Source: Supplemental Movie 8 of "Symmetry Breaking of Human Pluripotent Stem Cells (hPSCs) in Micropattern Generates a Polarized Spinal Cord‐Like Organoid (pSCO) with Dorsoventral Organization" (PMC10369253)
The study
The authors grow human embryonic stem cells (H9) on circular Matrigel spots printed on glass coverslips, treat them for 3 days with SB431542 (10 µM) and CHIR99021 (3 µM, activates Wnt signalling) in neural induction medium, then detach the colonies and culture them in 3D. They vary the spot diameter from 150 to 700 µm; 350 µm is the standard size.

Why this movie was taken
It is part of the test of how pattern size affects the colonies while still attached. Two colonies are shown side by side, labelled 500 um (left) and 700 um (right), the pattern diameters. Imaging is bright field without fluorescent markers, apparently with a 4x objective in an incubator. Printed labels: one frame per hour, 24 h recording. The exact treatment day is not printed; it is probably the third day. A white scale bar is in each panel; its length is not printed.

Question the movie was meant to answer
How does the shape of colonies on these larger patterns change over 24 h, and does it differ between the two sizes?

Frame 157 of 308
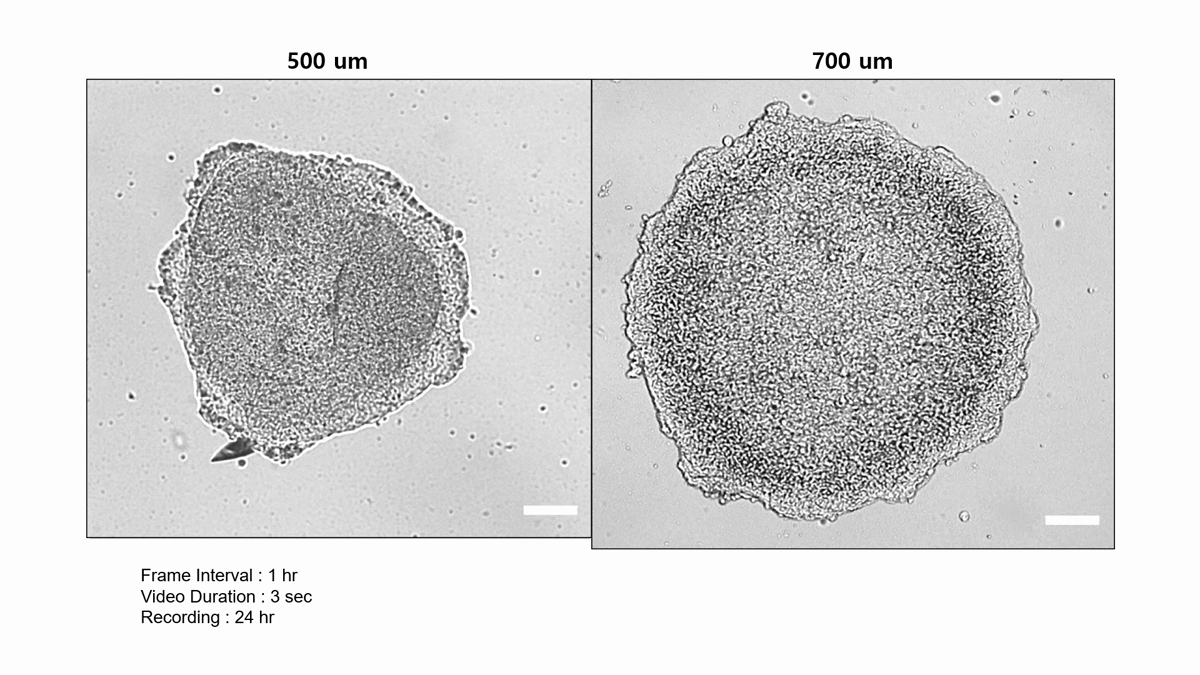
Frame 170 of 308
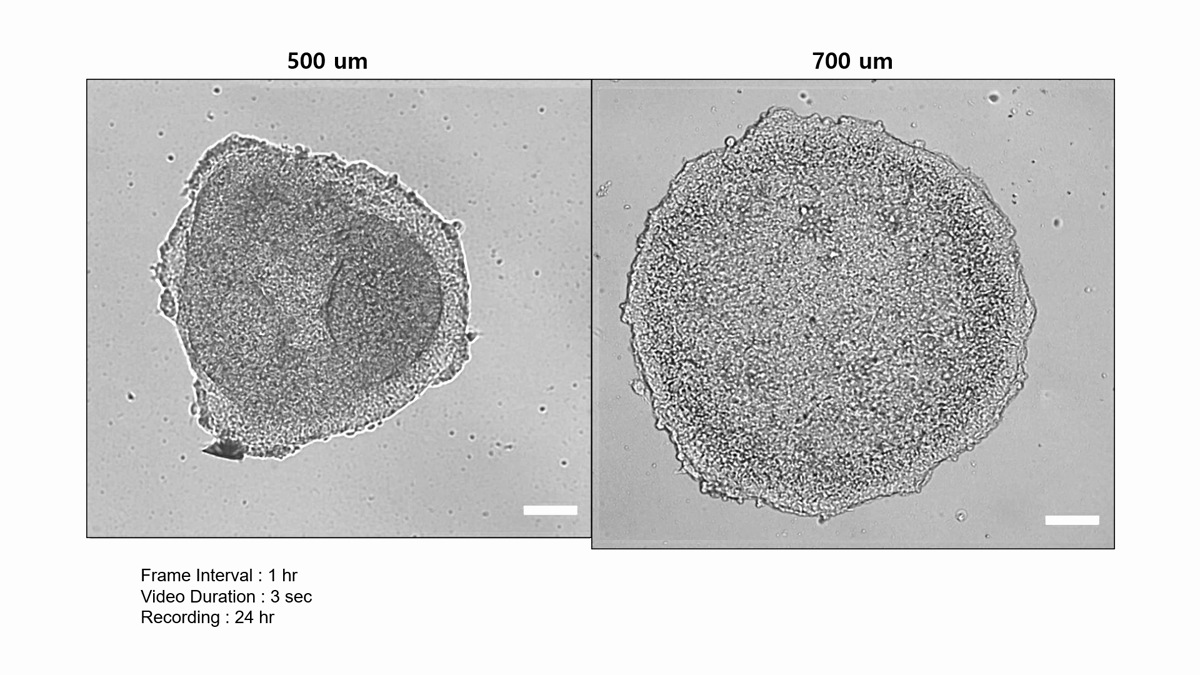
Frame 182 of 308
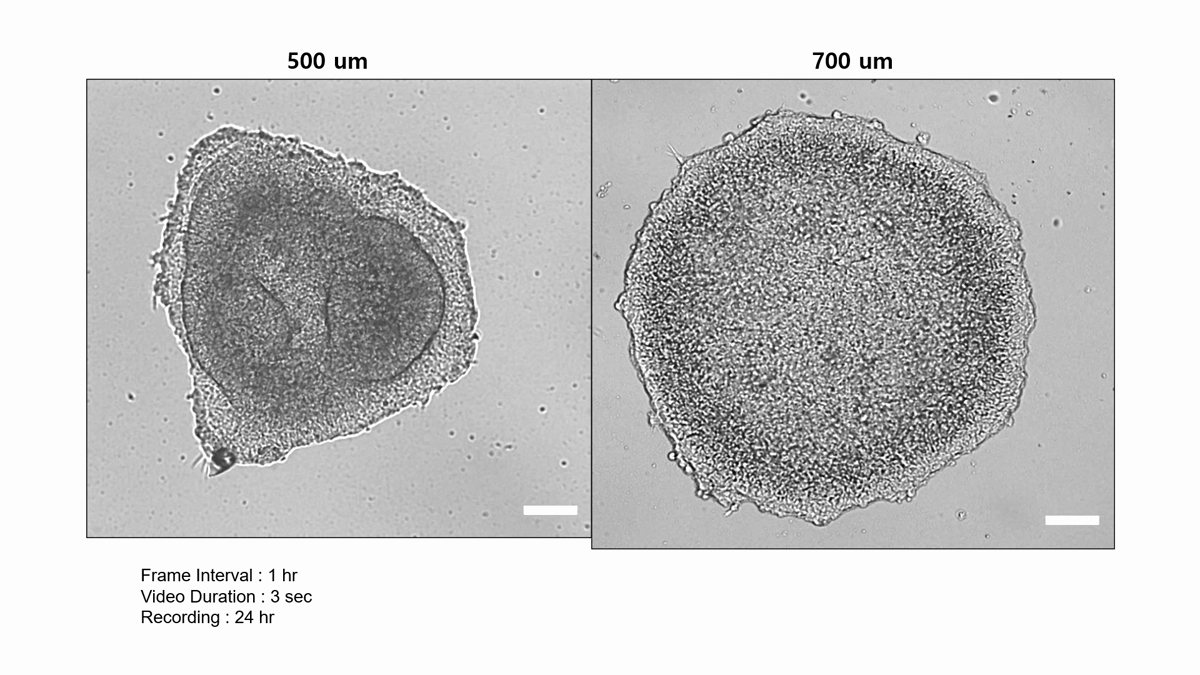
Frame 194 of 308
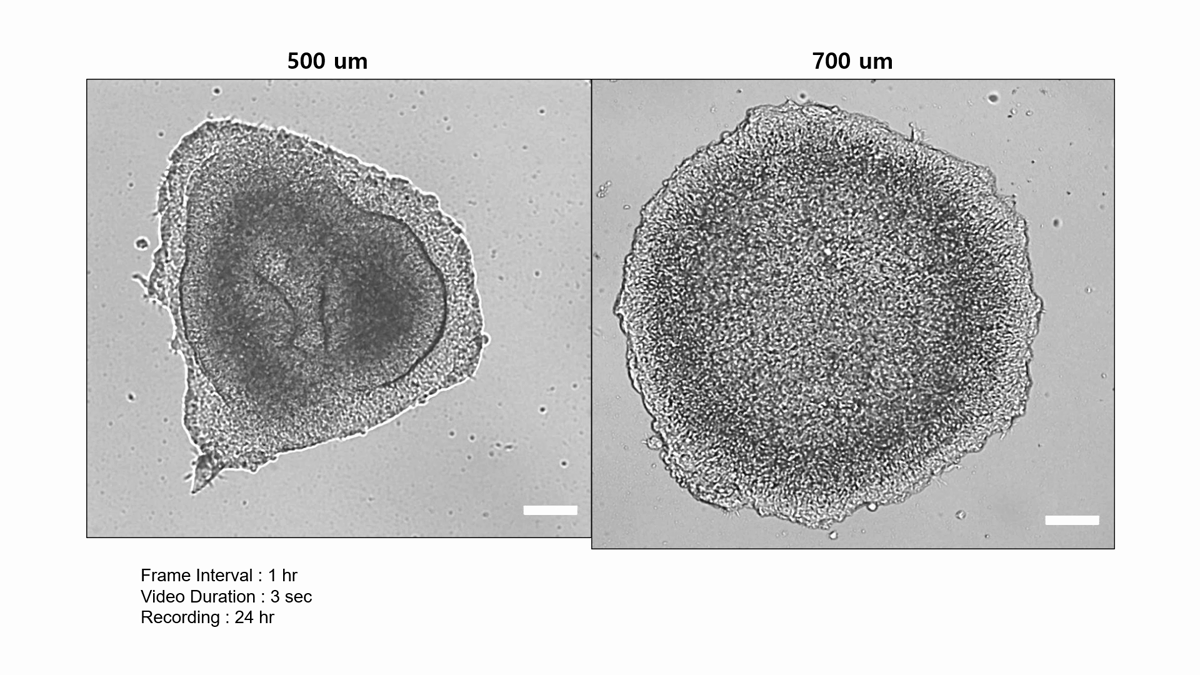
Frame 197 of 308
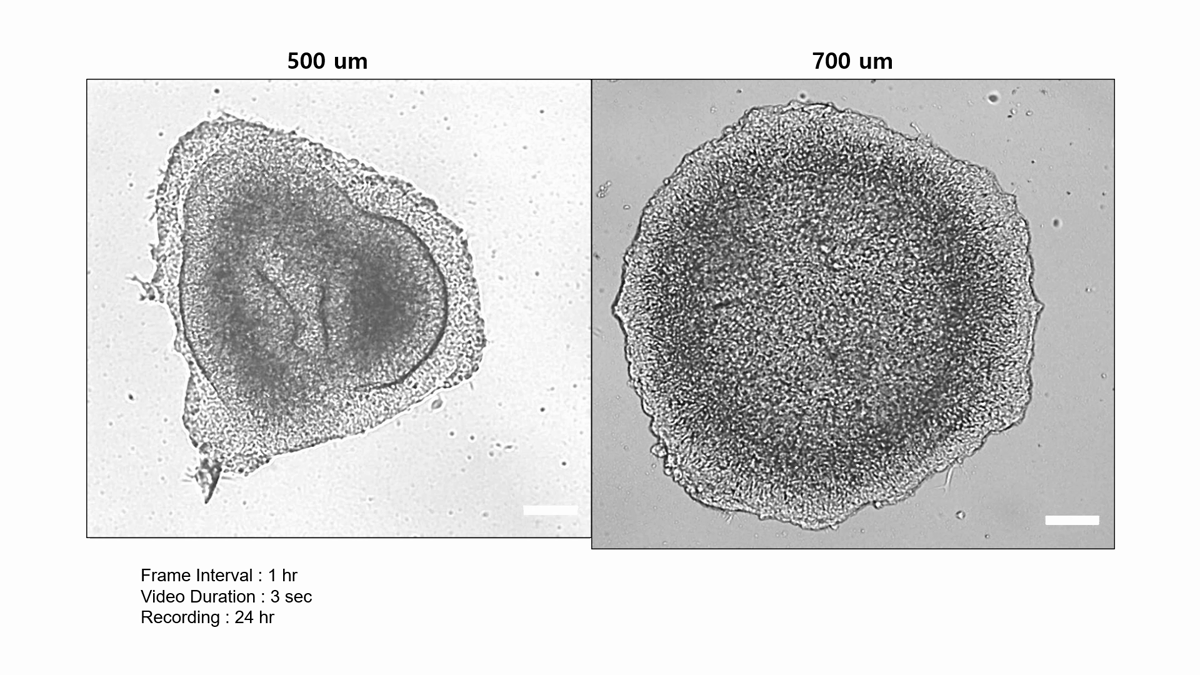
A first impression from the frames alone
Both colonies may build the same ring-shaped ridge of similar width, so diameter may set whether the inner lips meet. Seen: the 700 µm colony thickens as a ring around a paler centre. The 500 µm colony has dense tissue on opposite sides of a paler strip, joined by a dense bridge across the upper end, so its mass looks like a horseshoe. At the end, by eye and at similar printed bar lengths, the 500 µm lobes and the thick band in the 700 µm colony look comparable in width, while the open centre is much larger in the 700 µm colony. Inference: thickening may start a roughly fixed distance inside the edge and give a ridge of intrinsic width. A small colony would then close to a mound, a medium one to a seam, and a large one would stay an open ring. This would replace 'large colonies are slow' with a geometric threshold. One colony per size, the early asymmetry of the 500 µm colony and the single focal plane limit it.

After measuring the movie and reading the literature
Stem cell colonies build same-width ridges, already reported
Colonies on larger spots rise as a ring whose width, as the source paper already measured, is about 200 µm and similar to the mound on smaller spots; the extra idea that diameter alone decides whether the ring closes to a seam is contradicted by the other 500 µm colonies shown.

When human pluripotent colonies on round spots are pushed towards caudal neural fate, small ones raise a central mound and large ones a ring. The first reader proposed that both are one ridge of constant width, so diameter decides the shape. This movie alone cannot show equal width, but the source paper already does.

With one colony per size, outline-to-lip widths are about 240-275 µm for the 500 µm lobes and about 150 µm for the one readable part of the 700 µm ring. These do not match, and the larger ring has no continuous inner lip. Half-height width in the 700 µm colony is steady at about 105-135 µm over 25 h.

The ring itself is real in that colony. Its contrast more than doubles, and its centre also thickens more than threefold before levelling after about 19 h. The 500 µm colony forms a horseshoe round a narrowing pale strip, but it is triangular and already creased in the first frame, so its ring stage is not seen.

The constant width comes from the paper. Its text calls mound width at 200-350 µm similar to donut width at 500-700 µm and suggests the same cell-intrinsic properties. Figure 6B shows about 180-205 µm from 250 to 700 µm, though only about 125 µm at 200 µm. In two of two other movies where I could read it, width is near 200 µm.

The reader's addition, that a medium colony closes to a seam, goes against the count. Of three 500 µm colonies shown, only this one nearly closes by the end of day 3; Figure 6A and Movie 9 show open rings, and the latter closes over roughly 12 h after detachment. Delay in larger colonies is not ruled out either: the 700 µm colony starts less dense and catches up in mean density by about 17 h, but no attached 700 µm colony is followed further.

What I did not find in the figures read is the inward movement of the ring: 18 of 24 sectors moved inward, median 56 µm, with drift of at most about 4 µm where measurable, but 3 sectors moved outward by 72-112 µm and 7 touch the frame edge at the end. It is one colony in one focal plane, and its cause is untested.

The nearest other work opened shows size-dependent annular folding (PMC7927627) and size-dependent rosette number (PMC6205811). I score the finding as in the source paper, with low interest.

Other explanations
(1) Delay: the 700 µm ring would close later. For: lower mean density at the start (0.083 vs 0.109), similar by h 17 (0.190 vs 0.185), centre still filling to about h 19; a 500 µm ring closes later in Movie 9. Against: similar widths in Fig. 6B; centre density level after h 19 (0.237, 0.242, 0.239), and ring contrast does not fall. As a contributor about 0.35. The test, a 700 µm colony followed beyond 25 h while attached, does not exist here.
(2) The seam reflects this colony's odd shape: triangular, creased in the first frame, while the 2 other 500 µm colonies are rounder and open. About 0.65 for the seam alone; compatible with the main explanation.
(3) Optical artefact: exposure jumps excluded, background steady at 187-195, drift small, 3D stains show elevation. About 0.03. Bright-field density is not height, however.
(4) Width scales with diameter: against Fig. 6B from 250 to 700 µm; the 200 µm point fits it. About 0.07.

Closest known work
Nearest: PMC10369253 (source, opened): same width comparison over more diameters and same inference. Left as new: only the inward movement of the ring in one colony.
PMC7927627 (opened at passages): annular fold of a T+/SOX17+ rim round SOX2+ tissue, with the extent of folding changed by colony size; different induction, and constant ridge width not found in the passages read.
PMC6205811 (opened at passages): pattern diameter favours one or several neural rosettes (optimum 200-250 µm forebrain, 150 µm spinal); a related size threshold, but rosette size is stated not to be conserved across areas.

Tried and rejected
Edge-distance profile as a width for the 500 µm colony: too asymmetric, depth only about 275 µm. Width at 75% of peak: lobes merge, values from 77 to about 680 µm. Automatic inner lip at 700 µm: fragments only. Right colony of Movie 1: too many lines for a reliable width. First segmentation cropped the panel tops and was replaced. Four literature searches gave nothing closer than the source.

